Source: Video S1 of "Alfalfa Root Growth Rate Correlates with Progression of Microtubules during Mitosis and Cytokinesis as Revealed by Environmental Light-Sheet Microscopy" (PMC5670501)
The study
The authors use long-term light-sheet microscopy on living roots of transgenic alfalfa (Medicago sativa) plantlets derived from somatic embryos. They measure root elongation and time the microtubule arrays of dividing cells (preprophase band, mitotic spindle, phragmoplast) in the epidermis and first outer cortex layer.

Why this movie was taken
It is one of three example movies, each showing a root from a different one of the groups into which nine roots were sorted by growth rate. No drug or stress treatment is applied. The plant stably expresses 35S::GFP:MBD (green), a microtubule marker made of GFP fused to the microtubule-binding domain of mammalian MAP4. Single panel showing the apical part of the root, which grows vertically in culture medium at 22°C. Z-stacks were taken every 5 min for about 3 h (printed clock 0.0 to 2.9 h); whether the movie shows projections or single planes is not stated. Scale bar 20 µm; the field is about 290 µm wide.

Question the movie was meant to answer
How much does this root elongate during the recording, and what do its GFP-labelled microtubules look like over that time?

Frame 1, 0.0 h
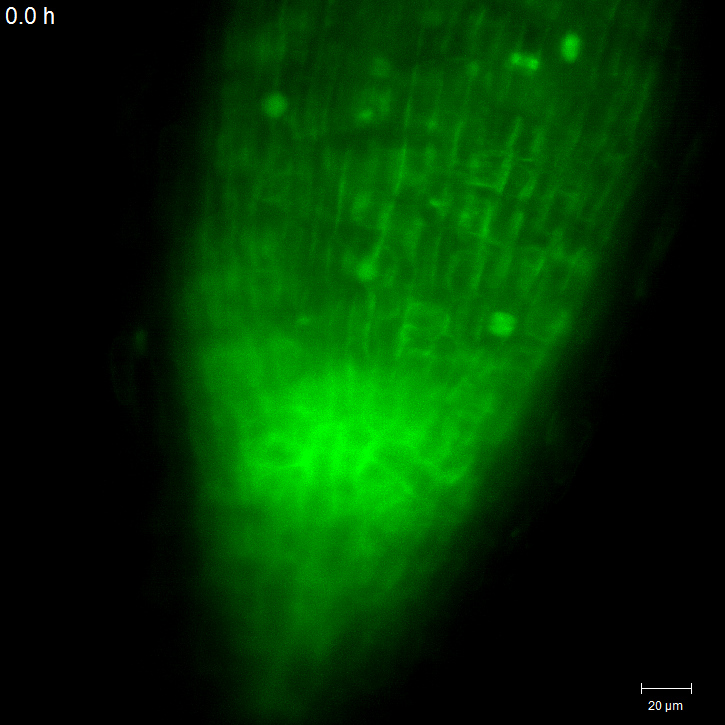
This is the growing apex of an alfalfa root, pointing down: a tapering cap over a meristem whose cells are stacked in files running back toward the older root. Meristem divisions add cells to these files, and cells further back elongate and push the tip forward, so tip displacement sums expansion along the root, possibly including tissue beyond this field. In root cells generally, cortical microtubules guide cellulose deposition and so bias expansion along the axis; for division they reorganise into a preprophase band, then a spindle, then a phragmoplast that builds the new cell wall. GFP:MBD binds along microtubules, so both kinds of array can be followed in this untreated root while its elongation is measured.

At the start the meristem appears to be proliferating. Most cells carry label along their edges, outlining narrow files with short cross walls, while a few scattered cells hold compact bodies about 10 µm across, probably mitotic arrays. One short transverse pair of bright spots could be a phragmoplast or a preprophase band seen edge-on; only its progress will tell. The strongest signal lies near the meristem–cap transition, perhaps from small, cytoplasm-rich cells or higher expression, though blur from overlapping layers hides individual microtubules there. Growth rate cannot yet be judged.

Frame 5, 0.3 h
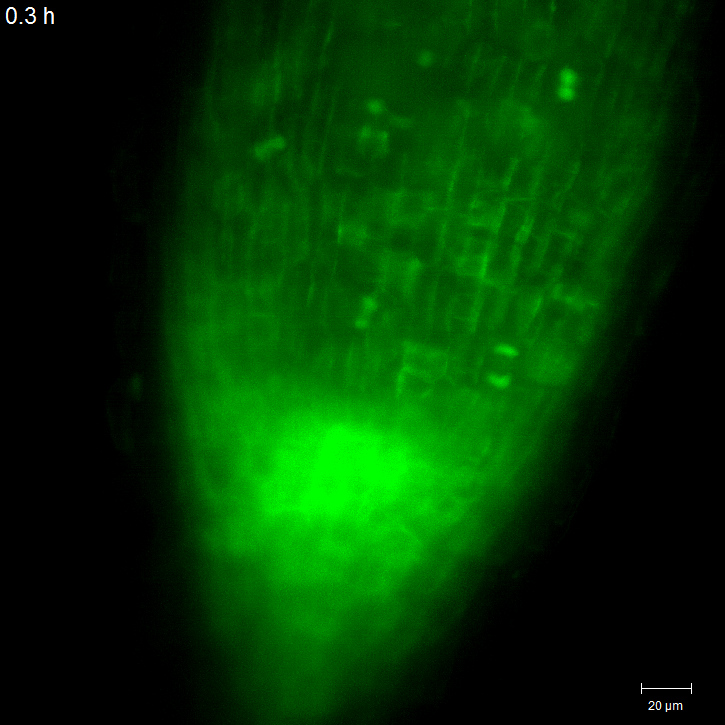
Several meristem cells pass through mitosis and probably begin cytokinesis while the root carries them forward. On the flank just above the cap, a round compact array, probably a spindle, flattens into a body longer across the file than along it, perhaps anaphase with the poles set across the root. It rounds up again, then opens into two transverse bars that move about 12 µm apart along the root axis. This fits a phragmoplast whose centre clears as microtubules turn over and reassemble at its margin; the orientation suggests a new wall parallel to the axis. Separating half-spindles remain possible. Two other compact bodies become axial pairs, while a round one in the upper meristem flattens into a transverse bar, probably a young phragmoplast laying a cross wall. The earlier transverse pair fades, leaving its identity unresolved.

Cells along the meristem advance together by roughly 16–18 µm, about 50 µm/h. Such uniform displacement suggests that most elongation occurs in older tissue beyond the field, though whole-root movement could contribute. Brightening near the cap comes with lost detail, so it may reflect optical changes.

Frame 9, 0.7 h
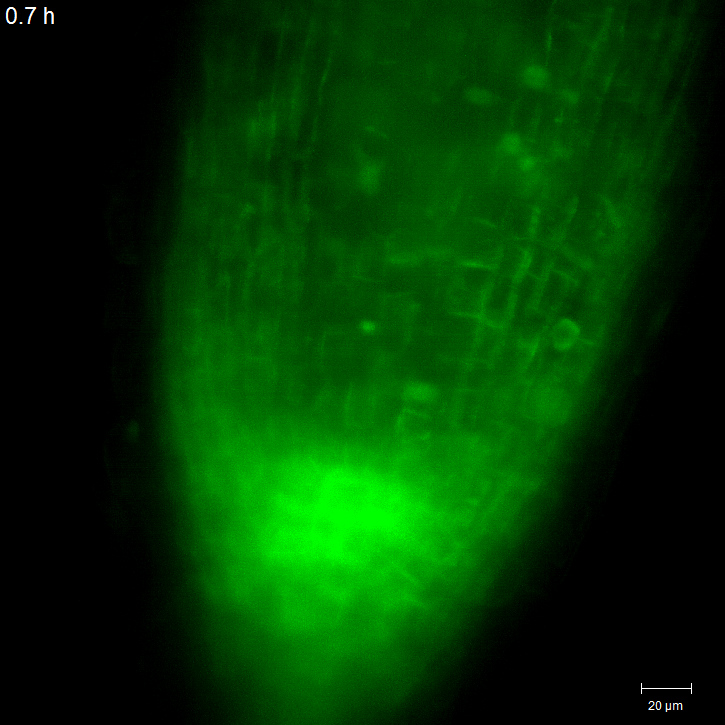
Several meristem cells appear to finish cytokinesis. In the flank cell, the two bars move from about 12 to 18 µm apart while shrinking, then vanish by 0.6 h. This favours opposite edges of an expanding phragmoplast over separating half-spindles: microtubules presumably disassemble as the new longitudinal wall meets the parental walls. A more central axial pair does the same slightly later, losing its lower edge first. In the upper meristem, the transverse array divides into two edges, and the outer one persists longer, so the cross wall probably attaches on one side first. Another cell's axial pair instead converges into a widening transverse bar that fades, perhaps late anaphase leading to a cross wall.

New divisions may be starting: label condenses into a compact body, probably a spindle, in a cell just above the cap, while another cell gains a ring resembling prophase microtubules around its nucleus.

Meristem and cap advance together another 16–18 µm, so growth holds near 50 µm/h.

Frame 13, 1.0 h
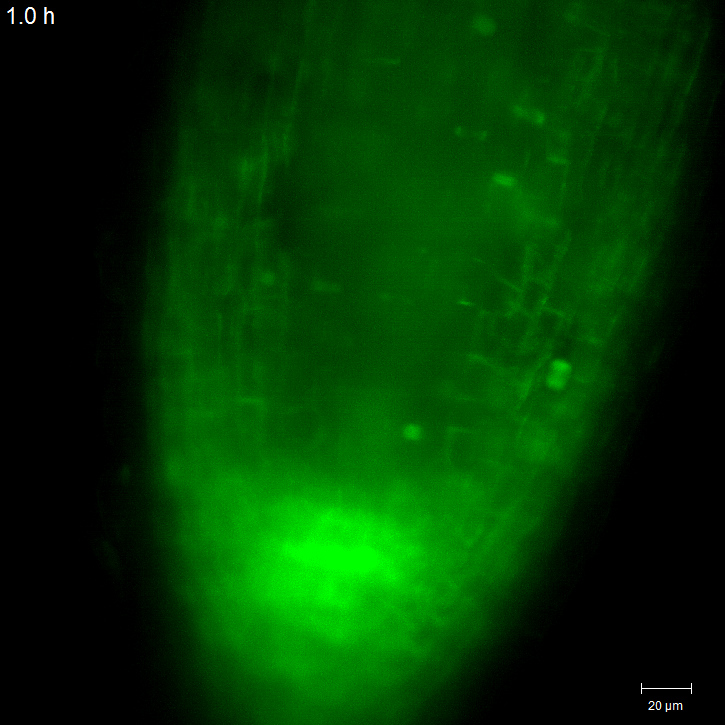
Several cells now run from mitosis into cytokinesis, almost in step. In the flank cell, the microtubule ring gives way within about 5 min to a filled body, fitting nuclear-envelope breakdown and spindle assembly. It stays compact for roughly 10 min, then lengthens along the root axis into two lobes with a dimmer middle by 1.0 h: probably anaphase or an early phragmoplast, which would predict a cross wall.

Two upper meristem cells are further along. Their rounded arrays narrow into bright transverse bars, widen, then dim centrally, leaving label at both ends. This is expected when a phragmoplast spreads outward while microtubules disassemble behind its edge, where the new cell plate is already deposited. A neighbour has reached the bar stage. Just above the cap, a broad, probable spindle becomes squarer, then contracts to about 7 µm, perhaps a young phragmoplast.

Meristem and cap advance another 15–17 µm, again near 50 µm/h and nearly uniformly, so division coincides with steady growth without visibly altering it. Central cell outlines fade, possibly because the imaged depth shifts.

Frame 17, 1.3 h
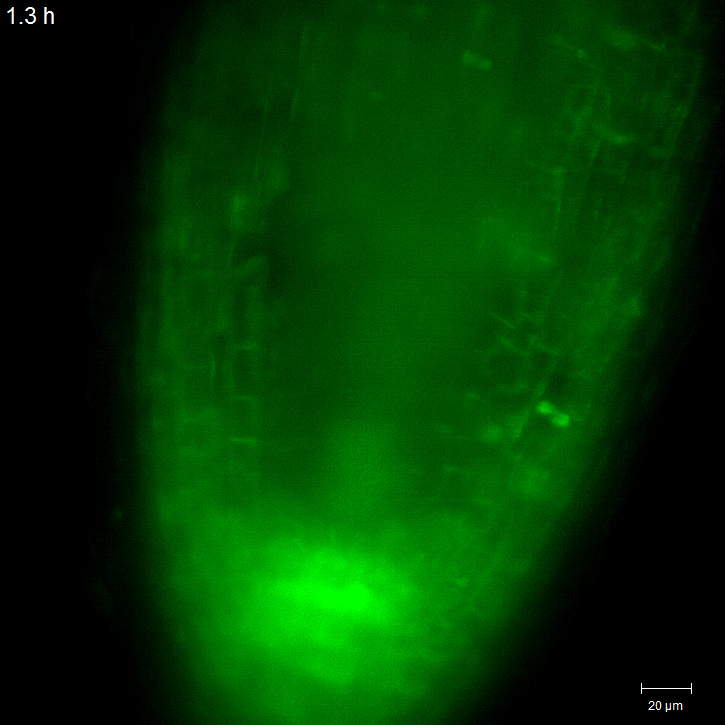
The flank cell above the cap now builds the cross wall predicted earlier. Its two axial lobes draw together into a short, bright body by 1.1 h, then become a transverse bar that widens and splits into two spots about 9 µm apart. Spindle remnants probably gave way to a compact phragmoplast between the daughter nuclei; its microtubules now depolymerise over the completed centre of the cell plate and persist at the growing edges.

The contracted array nearer the root centre also proves to be a phragmoplast. It spreads to about 10 µm within 5 min, then loses its inward edge while the outward one lingers, and disappears by the current frame. Such lopsided endings, repeated in an upper meristem cell, suggest that the plate reaches one parental wall first. Another upper cell goes from a compact body to a bar with two bright ends.

Between the flanks, a diffuse wedge of label tapering toward the cap emerges, probably the tip of the stele. The view has therefore moved from outer files into the root's interior, which would also explain the vanishing central cell outlines.

Meristem and cap advance together another 15–16 µm, 45–48 µm/h, so these divisions proceed with little change in growth.

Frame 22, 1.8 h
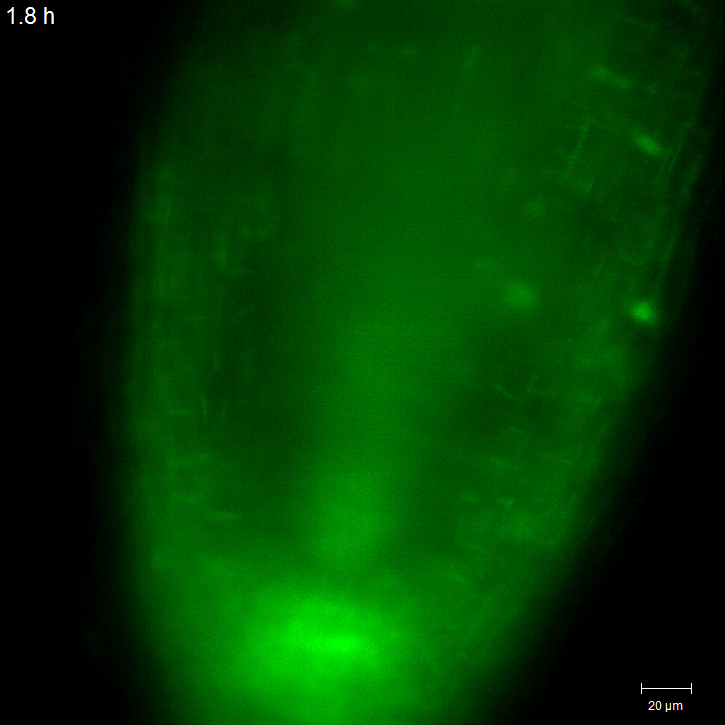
Cytokinesis finishes in one cell as others begin it. In the flank cell above the cap, the bright pair collapses to faint traces within 5 min, fitting rapid disassembly once the cell plate meets the parental walls.

In the upper meristem, a compact body widens from 1.6 h into a transverse bar and dims; another tightens by 1.7 h and is a bar by 1.8 h. Both look like young phragmoplasts spreading to lay cross walls. In an outer cell further down, an axially elongated array shortens to a bright body about 8 µm long, the step that preceded the bar in the flank cell, so a cross wall probably follows. Deeper in, diffuse label gathers into a rounded 12 µm body, perhaps a blurred spindle.

Cap and meristem advance together about 18 µm in 25 min, roughly 45 µm/h, near the earlier pace. Cortical outlines fade on the opposite flank, more likely from changing depth than microtubule loss.

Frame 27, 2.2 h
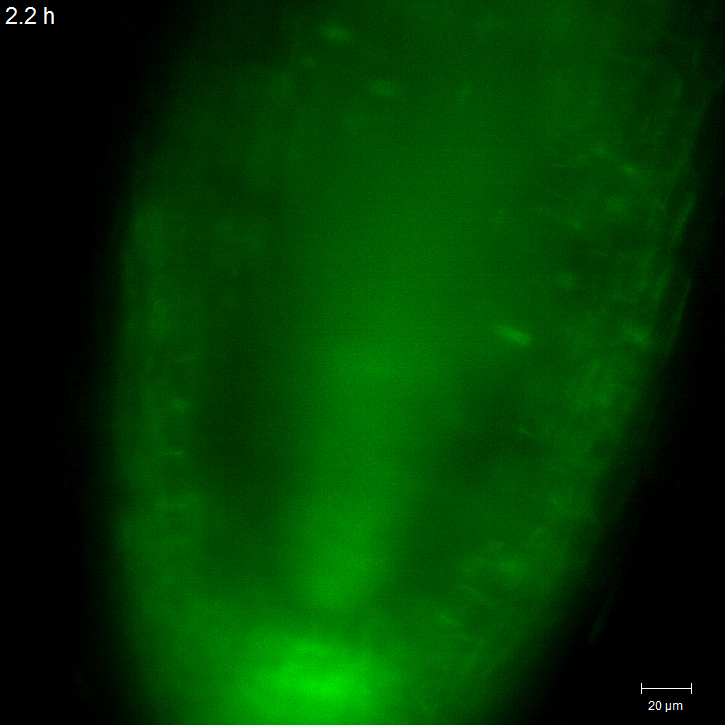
Cytokinesis again runs to completion, now in cells at several depths. The outer flank cell lays down the cross wall predicted earlier: its compact body becomes a transverse bar within 5 min, brightens and widens until about 2.0 h, then falls to faint traces, fitting phragmoplast spread followed by disassembly. Higher on that flank, the young phragmoplast splits by 1.9–2.0 h into two spots 12–14 µm apart, which then dim, so its plate is probably nearing or reaching the side walls.

The blurred deeper body now looks like a true spindle: it stays rounded for about 15 min, contracts by 2.1 h, then spreads into a bar, probably a phragmoplast starting a cross wall. Two compact arrays near the older end of the field may be further divisions, although one partly moved in from beyond the field.

Cap and lower meristem advance about 16 µm in 25 min, nearly 40 µm/h and slightly slower than before. The upper flank arrays shift less, but changing array shape and slight root tilt could explain that.

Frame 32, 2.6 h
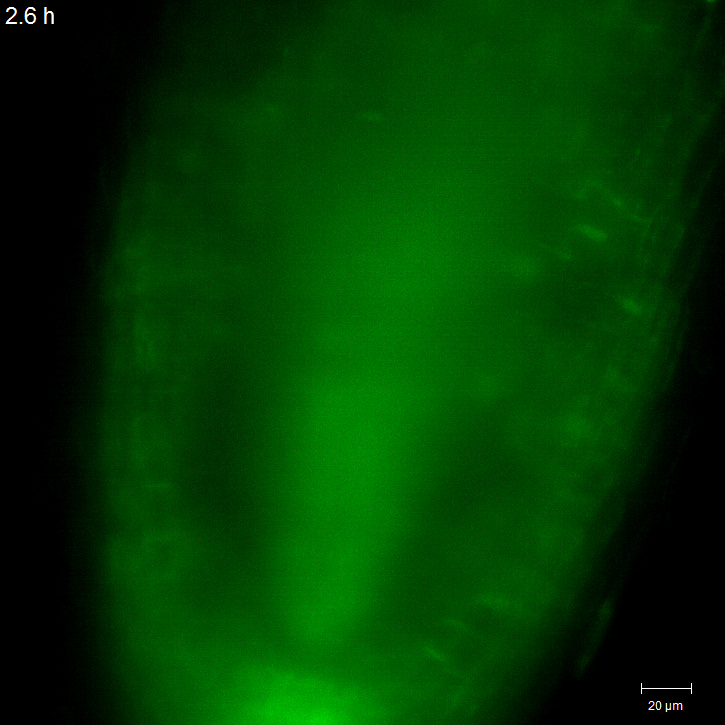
The deeper cell, which began its cross wall in the last interval, probably finishes it now. Its bar widens to about 14 µm within 5 min, then its stele-facing part fades while the end toward the root surface lingers until 2.5 h. This is another lopsided ending, fitting a plate that anchors on its inner side first, unless it is tilted out of focus.

Both arrays near the older end now look like divisions. One widens from a 10 to a 15 µm bar, resolves into two spots about 9 µm apart and fades, as a spreading phragmoplast should. The other stays broad, probably a squat spindle, until 2.3 h, then dims, contracts to about 6 µm and is a thin bar by 2.6 h, probably a young phragmoplast.

In the upper flank, a diffuse body becomes a transverse bar about 11 µm wide at 2.3 h that barely changes for 20 min. Earlier phragmoplasts widened and cleared within about 15 min, so this could equally be a squat spindle. Below it, another compact array appears by 2.5 h, its stage unclear. On the opposite flank, a thin transverse line persists, fitting cortical label along an existing cross wall.

Meristem files and stele tip advance together about 13–15 µm along the tilted axis, roughly 35 µm/h. Growth appears to be slowing, though still without stopping division.

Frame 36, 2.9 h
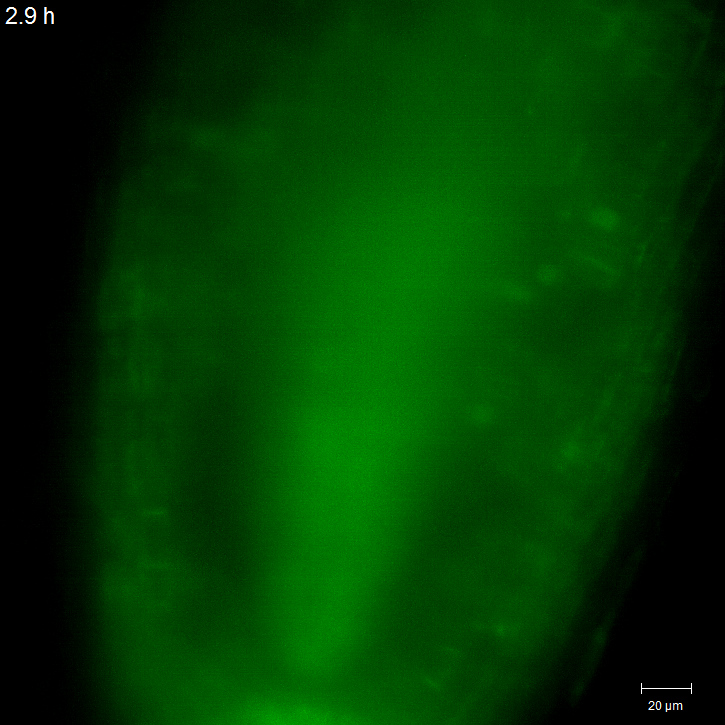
Growth continues at the reduced pace. Stele tip and lower flank cells advance about 11 µm in 20 min, roughly 33 µm/h. Two transverse walls in one flank file stay about 21 µm apart as they move, so these cells barely elongate, and most tip movement must arise in older tissue, unless the whole root shifts. Summed over these notes, the apex advances roughly 125–130 µm in 2.9 h, slowing from just over 50 µm/h.

Division persists. In the upper flank, the unchanging bar gives way to a broader, dimmer body by 2.7 h, and by 2.8 h a thinner line about 16 µm wide appears, roughly 5 µm from where the bar should have been carried. It may be a phragmoplast that has nearly spanned the same cell, or an array or wall in a neighbour brought in by changing depth. The compact array below it fades. Nearby, a faint ring at 2.8 h becomes a filled 11 µm body by 2.9 h, resembling the earlier ring-to-spindle step. Deeper in, one diffuse body narrows into a short bar and another becomes compact, probably mitotic arrays, although shifting depth may sharpen them.

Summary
An alfalfa root grows as meristem divisions supply cells to files and expansion of older tissue pushes the apex forward; microtubules probably guide expansion and build the division arrays. From 0.0 to about 1.3 h the apex advances near 50 µm/h, then gradually slows to about 33 µm/h by 2.9 h. Meristem and cap move nearly as a unit: cells about 180 µm above the cap advance only some 6–12% less than the cap. Most of the expansion therefore probably lies beyond the field, as in other roots, where expansion is slight in the meristem and steep in the elongation zone (PMC10671601).

Divisions continue throughout. The clearest cell, on the flank above the cap, carries a microtubule ring at 0.7 h, which becomes a spindle, then a transverse phragmoplast that has split into two bright edges by 1.3 h. The label collapses soon afterward, as expected when a cell plate reaches the parental walls. Other cells form transverse bars around 1.0, 1.8, 2.2 and 2.6 h, so new cross walls keep being added. The view shifts from outer cell files at 0.0 h to a median-like view, with the stele emerging from about 1.1 h and clear by 2.2–2.9 h.

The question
The movie answers this well for displacement, less well for microtubules. The apex advances roughly 125–130 µm in 2.9 h, averaging about 44 µm/h. The first two-thirds hour adds about 35 µm and the following one 33 µm; the final interval, 2.2 to 2.9 h, adds about 26 µm. This is an estimate from tracked tissue: the cap tip leaves the field and whole-root drift cannot be excluded. In the companion movies of medium- and slow-growing roots the tip region advances only about 10–12 µm/h, so this root is some four times faster and, by elimination, represents the fast group.

GFP:MBD outlines cortical edges of the files most clearly at 0.0 and 0.7 h, and labels a prophase-like ring (0.7 h), probable spindles and phragmoplasts (1.3, 2.2 h). No clear preprophase band is identified. Later fading of cortical label probably reflects imaging depth, so microtubule loss cannot be judged.

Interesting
Several phragmoplasts seem to finish on one side first (about 0.6, 1.2 and 2.5 h). In four of them, on both flanks, the edge toward the root surface lingers, although not every cell follows this. The cell plate may anchor on its inner side first, as in the polarised cytokinesis known from other plant cells. Confidence is moderate to low, because a tilted plate could leave focus unevenly. Imaging full z-stacks with a cell-plate dye such as FM4-64 would test this.

One flank cell at 0.3–0.6 h shows two bars separating from 12 to nearly 19 µm along the root axis, suggesting a longitudinal division that would widen or add a file. Its steps, a body stretched across the file, a compact body, then two parting edges that vanish, match those of the ring cell turned by a right angle, and no phragmoplast follows between the bars. Confidence is moderate, since no chromosomes or walls are seen. A histone marker and a membrane marker would show them.

Advance slows by about a third while divisions persist, so short-term growth rate may depend on the elongation zone rather than on division. The companion roots slow by only about 5–20%. Confidence is low: the root tilts and changes depth, and illumination might also slow it. Tracking the root in 3D over a longer field, at different light doses, would separate these.

